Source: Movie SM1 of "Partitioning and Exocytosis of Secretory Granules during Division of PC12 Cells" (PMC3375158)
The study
The authors use electron microscopy, immunostaining and live imaging to ask where secretory granules, the hormone-storing organelles of neuroendocrine cells, go when a cell divides, and whether they can still be released. The cells are PC12, a rat pheochromocytoma line, enriched for mitosis with a thymidine block and release.

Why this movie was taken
It follows one living cell through division with both markers visible. The cell co-expresses hCgB-DsRedExpress (red), a fluorescent marker of secretory granules, and EGFP-tubulin (green), which labels microtubules. Single panel, two colours merged, so overlapping signal looks yellow to orange. It was probably recorded by wide-field fluorescence, as described for cells with these two markers, so out-of-focus blur is expected. The printed clock (h:min:s) runs from 0:00:00 to 0:43:30 over 59 frames; the frame interval is not stated. No scale bar is visible in the first and last frames.

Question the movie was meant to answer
Where are the secretory granules relative to the microtubules as the cell divides, and does their distribution change over time?

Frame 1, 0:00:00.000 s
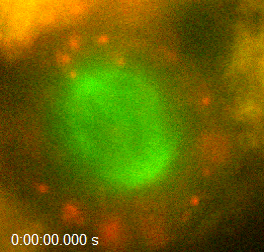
PC12 cells are neuroendocrine cells that package hormone into dense-core secretory granules. In interphase, such cells typically carry granules along microtubules toward the cortex, where actin and tethering proteins hold them until calcium triggers exocytosis. Mitosis dismantles that microtubule array and rebuilds it as a spindle, so the granules lose their usual tracks just when they must be shared between two daughters. Granules have no known dedicated segregation machinery comparable to kinetochores, so they could be inherited by riding the spindle or simply by being dispersed through the cytoplasm. EGFP-tubulin and hCgB-DsRedExpress let the movie test this.

The cell is already in mitosis: its tubulin is concentrated in a broad oval body with two opposite, brighter caps, which I read as the spindle poles. The dimmer middle is probably where chromosomes exclude tubulin, suggesting prometaphase or metaphase, though DNA is unlabelled and an earlier stage, with asters flanking a nucleus, cannot be ruled out in this blurred view. Distinct granules lie in the surrounding cytoplasm, many probably near the cortex, with a few close to one pole and almost none resolved within the spindle. The spindle thus seems to exclude granules, although its bright tubulin could mask faint ones.

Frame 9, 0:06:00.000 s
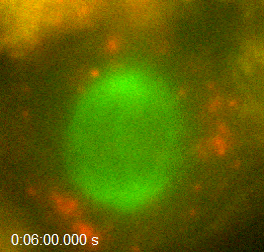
The mitotic cell is reorienting its spindle rather than separating its chromosomes. The two tubulin-rich poles swing together by roughly 35 degrees, almost all within the first four minutes, while neighbouring cells shift only slightly and do not turn, so the field itself is not rotating. In other cells, cortical dynein pulling on astral microtubules drives such rotation. Some granules near the poles appear to shift the same way, so the cytoplasm or the whole rounded cell may be turning too. The spindle remains one body with a dim middle, which fits prometaphase or metaphase; its slight apparent enlargement could be a change in tilt or focus.

The granules rearrange but remain almost entirely outside the spindle, supporting its exclusion of them. Some gather into loose clusters beside the spindle flank and beyond one pole, while one lies against a polar edge. Whether they ride astral microtubules or are carried by cytoplasmic movement cannot be decided, because individual granules are hard to follow.

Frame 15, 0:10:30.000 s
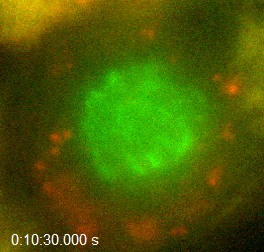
The cell is swinging its spindle back the way it came and changing its orientation or architecture, with no sign that the chromosomes have separated. The pole-to-pole axis turns roughly 30 degrees, mostly between 7:30 and 9:00 and opposite in sense to the first swing, so the spindle is rocking rather than turning steadily to one final orientation. The long oval then shortens, its dim middle fills in, and each smooth polar cap breaks into several tubulin-rich foci at a ragged edge, until the body is almost round. Out-of-plane tilt is probably part of this, because an oblique spindle looks shorter and overlays polar microtubules on its centre. Microtubules bundling into separate fibres, or real compaction, could add to it, and a focus shift cannot be excluded; the foci alone do not show extra poles.

One granule breaks the earlier pattern, overlying the upper pole from 7:30 and fading by 9:45. It may sit within the spindle or simply above or below it. The other granules redistribute around the spindle, several now along a flank that had few, so their positions are not fixed by lasting anchorage.

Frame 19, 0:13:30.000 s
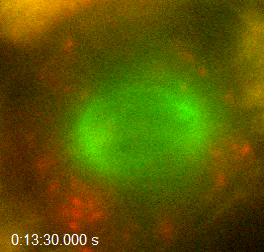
The spindle swings back into view as a smooth bipolar oval, so the cell is still reorienting it rather than pulling its chromosomes apart. Most of the change comes between 11:15 and 12:00, when the ragged, nearly round body becomes a long oval with one tapered pole. Its axis emerges roughly 50 to 60 degrees beyond the last clear one at 9:00, in the same sense as that swing, then drifts about 10 degrees more. So quick a recovery supports the earlier reading of tilt and argues against lasting extra poles. By 13:30 two tubulin-rich caps flank a dimmer middle, probably the chromosome region, but their separation has not clearly grown since 12:00. This fits late prometaphase or metaphase; anaphase onset cannot be confirmed without a DNA marker.

A granule overlies the spindle near one pole at 12:00 and probably again at 12:45, then is no longer resolved. It may have been inside, or above or below. Most others stay outside, gathering beside that pole's flank, with fewer beyond the opposite pole, so their distribution is currently uneven.

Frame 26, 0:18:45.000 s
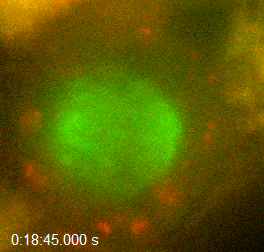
The cell still holds a single bipolar spindle and keeps turning it, without visible chromosome separation. The pole-to-pole axis swings back by about 20 degrees between 13:30 and 18:00, while tubulin streaks, probably microtubule bundles, run inward from the poles at 14:15 and 15:00. The poles move no farther apart. At 18:45 the spindle is shorter, broader and more evenly filled, somewhat as it was at 10:30, so renewed out-of-plane tilt is likelier than real compaction, though a focus change could contribute. Part of its sideways shift is field drift, since the neighbouring cells shift too. The spindle probably remains in metaphase.

Granules stay around the spindle, with none clearly resolved inside. They do not move as one body. A group beside one pole appears successively farther along the lower flank, covering roughly 75 degrees around the cell by 16:30, much more than the poles turn. Groups beyond the other pole and along the upper flank meanwhile hold their places or drift the opposite way. Identities are uncertain, but this weighs against the whole rounded cell simply turning with its spindle. Local cytoplasmic flow or microtubule-based transport of separate groups fits better, and such movement could even out the earlier imbalance before division.

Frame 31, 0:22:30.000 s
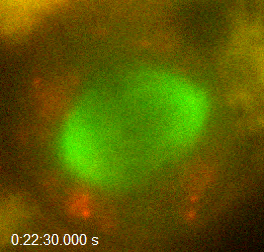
The cell brings its spindle back toward the viewing plane, and it may be nearing or entering anaphase. The axis turns about 20 degrees overall, rocking back briefly at 21:00, while the outer ends of the two tubulin-rich caps move roughly a fifth to a quarter farther apart. Much of that lengthening comes by 20:15, as expected if tilt is relaxing, which supports the earlier tilt reading. The slower increase afterward, with a much dimmer middle and a shallow notch on one flank by 22:30, could mean that spindle elongation is starting. It could equally be a metaphase plate seen edge-on, excluding tubulin, so chromosome separation remains unproven.

Granules still avoid the spindle body. One touches or overlies a pole's edge at 21:00 and is not resolved there afterward, so any contact seems brief. A cluster gathers just outside that pole by 21:00–21:45, then looks smaller, while others lie beyond the opposite flank. Granules therefore remain on both sides of the cell, perhaps through cytoplasmic flow or transient astral transport, but unevenly.

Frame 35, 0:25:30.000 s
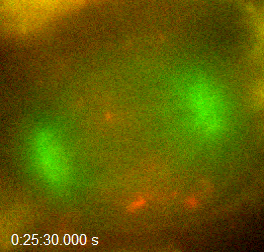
The cell has entered anaphase and is driving its spindle poles apart. Between 22:30 and 25:30 the centres of the tubulin caps separate by about 40%, with only a brief slow stretch around 24:00 to 24:45, while the axis barely turns. Tilt alone is unlikely to explain this, because each cap also narrows into a compact bar and the spindle between them fades. Pole-directed microtubule shortening (anaphase A) together with pole separation (anaphase B) would fit, and the earlier lengthening to 22:30 was probably the onset. No bright central bundles or furrow is resolved, though overlapping midzone microtubules may be too faint or out of focus.

A first granule may now be reaching the space the spindle had occupied, although most still lie along its flanks. The cluster near one pole moves toward the equatorial flank as that pole retreats, so it is not simply towed by it. One granule overlies that pole only at 24:00, and at 25:30 one appears between the poles, in or above the interzone. If it is inside, cytoplasm probably flows in as dense microtubules withdraw, which would favour granule sharing by dispersal.

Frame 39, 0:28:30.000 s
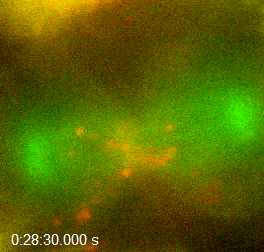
The cell has begun cytokinesis as its poles finish separating. The tubulin-rich poles move about another quarter apart, nearly all of it by 27:45, and round up. The equator narrows from both flanks, clearly by 27:45 and to probably less than half its former width by 28:30. An actomyosin ring, unlabelled here, presumably drives this furrow. Diffuse tubulin rises between the poles, perhaps as midzone microtubules, though no discrete bundles resolve and the narrowing cell may also bring more of it into focus.

Granules now occupy the interzone in force, bearing out the earlier hint of access. Only about three are resolved there at 26:15, but about nine are present by 27:00, before the furrow notch is clear. By 28:30 many merge into an irregular band across the waist, with single granules on either side and almost none at the poles. Because entry begins before obvious ingression, sweeping by the ingressing cortex cannot be the whole cause, although it probably helps to gather the band. Cytoplasmic inflow or plus-end-directed transport along midzone microtubules could bring the first granules in; recycling endosomes are transported toward the furrow in anaphase in other cells (PMC6664238). Either argues against inheritance by pole-towing. A flank granule bright at 27:45 is lost by 28:30, but defocus explains this as well as exocytosis.

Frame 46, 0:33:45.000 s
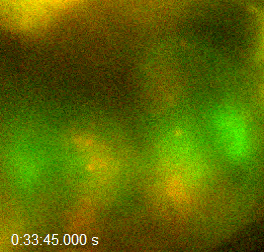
The cell is nearly finishing its furrow and partitioning the equatorial granules between its two daughters. The band at the waist resolves into two groups by 29:15, and these move farther apart as the waist thins, most clearly after 30:00. The furrow probably squeezes cytoplasm and granules to either side, although minus-end-directed transport could contribute. Both daughters receive granules, which remain mostly on the furrow-facing side, away from the poles.

Pole separation has levelled off, so anaphase B is probably over. Tubulin fills the bridge until about 30:45, strengthening the midzone reading, then splits into a mass on each side of a dimming furrow. In each daughter a darker gap separates this mass from the pole, probably where the unlabelled chromosomes or reforming nucleus exclude tubulin, as in telophase. The inner masses may be microtubules growing around the nucleus, where granules now overlap them. No midbody is resolved, and a thin bridge could persist out of focus, so abscission is not shown.

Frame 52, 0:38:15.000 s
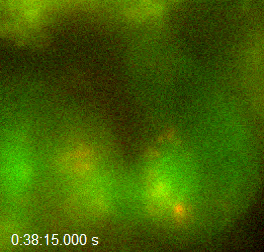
The daughters may be starting to remodel their spindle remnants, but the evidence is limited. In the right-hand daughter the polar tubulin narrows to a thin bar between 34:30 and 37:30 while dimming only slightly, and diffuse tubulin fills much of the gap toward its inner mass, as if interphase microtubules were beginning to grow. The other pole persists and even brightens, so disassembly may be uneven, or the daughters may be tilting. At 38:15 the right-hand pole drops out of view, the left inner mass brightens, and a faint tubulin bridge joins the two masses beneath the furrow notch. This supports incomplete abscission, although the neighbours change too in that last step, so a focus or position shift may have hidden the pole and exposed a bridge already there. No midbody is resolved.

Granules stay in both daughters, mainly around the inner tubulin masses. The right-hand daughter's dense group drops along the furrow-facing side and resolves into a few bright granules. A separate cluster high on that side moves down toward the inner mass by 36:00, joining a granule that stays at the mass's upper edge through 37:30, perhaps held there by microtubules. In its sister, a granule appears beside the pole at 37:30, a first hint of spread beyond the furrow side.

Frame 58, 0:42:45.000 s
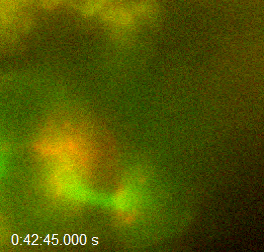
The daughters remain connected by an intercellular bridge of midzone microtubules, which they are probably compacting. The faint tubulin link at 38:15 resolves into a brighter cord by 39:45 and keeps narrowing until about 41:15 to 42:00, to little more than a third of its first apparent width. It then persists as a slender cord that flares into each daughter. This is the microtubule bundle expected to flank a midbody, although the midbody itself is not resolved and abscission is not seen. The earlier inner masses were therefore probably, at least in part, the flared ends of this bundle rather than only microtubules around nuclei. The bridge was likely out of focus before, and focus may account for some of the early narrowing.

Granules collect around the bridge ends in both daughters, with almost none resolved in the cord, perhaps because tightly packed microtubules exclude them. The left-hand daughter's group becomes more prominent, while its sister's dims after 39:00; the two were similar at 38:15 and focus may contribute, so unequal inheritance or exocytosis cannot be inferred. A few granules lie deeper in the right-hand daughter at 41:15–42:00, suggesting limited dispersal. The hazy granule signal in the cleft is probably out-of-focus material.

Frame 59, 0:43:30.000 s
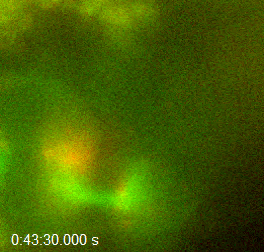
The daughters end the movie still joined by their microtubule bridge, so abscission has not occurred. The tubulin cord keeps its length and flared ends over these 45 seconds, which suggests a stable bridge, though no midbody is resolved. In the right-hand daughter, tubulin brightens and extends from the bridge end along the furrow-facing side, perhaps as interphase microtubules regrow. Tubulin signal also rises in much of the surrounding field, so focus or illumination may account for part of this.

Granules remain on both sides of the bridge, with almost none resolved in the cord. The left-hand daughter's group lies slightly closer to the bridge, while the patch below its sister's bridge end fades, a change too brief and blurred to call transport or exocytosis. Across the movie, granules were largely excluded from the spindle, entered the interzone at anaphase, and were then divided by the furrow. This favours inheritance through cytoplasmic partitioning over pole-towing, without showing that the shares are equal.

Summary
PC12 cells store hormone in secretory granules, normally carried on microtubules that mitosis rebuilds into a spindle. The cell starts with a bipolar spindle, probably in prometaphase or metaphase, and granules in the surrounding cytoplasm. Until about 22:30 it rocks the spindle back and forth, including probable out-of-plane tilting, while the granules rearrange outside it. Between 22:30 and 25:30 the poles separate by about 40%, which indicates anaphase although DNA is unlabelled, and they stop separating at about 27:45. As the dense spindle microtubules withdraw, granules enter the interzone in number by 27:00, just before the furrow is clear, and form a band across the narrowing waist by 28:30. The band divides from 29:15, leaving granules in both daughters by 33:45, mostly facing the furrow. One polar tubulin cap then narrows and drops out of view, and the midzone microtubules appear to compact into a bridge that still joins the daughters at 43:30. Abscission is not seen. Another movie from the same study shows the same broad order: exclusion from the spindle, an equatorial band, then division of the band. Dispersal followed by division at the furrow fits this sequence better than towing by the poles, although flow and motor transport cannot be separated here.

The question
Granules lie mostly outside the spindle before anaphase (0:00, 13:30), with only occasional ones overlying a pole. Their distribution then changes: a first one appears between the separating poles (25:30), about nine are there by 27:00, they band at the equator (28:30), and they occupy both daughters, overlapping the inner tubulin masses (33:45). At the end they gather near the bridge ends, with almost none resolved in the cord between them (43:30). The movie answers clearly at this coarse level that position changes with stage, but only partly how granules relate to microtubules. Blur cannot separate attachment from overlap, single granules cannot be followed reliably, and bright tubulin may hide some.

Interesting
Granule groups do not simply turn with the spindle (13:30–18:00). One travels roughly 75 degrees around the cell by 16:30, while the poles swing about 20 degrees over the whole span and other groups stay put or drift the other way. Local cytoplasmic flow or transport of separate groups fits better than whole-cell rotation, and cortical dynein may rock the spindle independently. My confidence is high for the rocking, moderate for the unequal granule movement and low for cause. Fast z-stacks with a membrane marker, with and without dynein inhibition, would distinguish these.

Granules gather at the equator and stay on the furrow-facing side (26:15–43:30). Entry begins before obvious ingression, so cortical sweeping is probably not the whole explanation. Plus-end-directed transport along midzone microtubules or cytoplasmic inflow could start it, perhaps placing granules for release near the cleft. In other cells, recycling endosomes are transported toward the furrow in anaphase (PMC6664238). My confidence is fairly high for the pattern and low for mechanism. Blocking kinesins, or separately myosin II, after anaphase onset while tracking granules would test it.

The daughters show unequal granule signal, with a much larger patch in one at 43:30. This could reflect unequal inheritance, which would be expected to vary between divisions if sharing is random. My confidence is low, because the signals were similar at 36:00 and 38:15 and diverge only around a focus and position shift. Whole-volume counts in many daughter pairs, compared with binomial sharing, would test it.

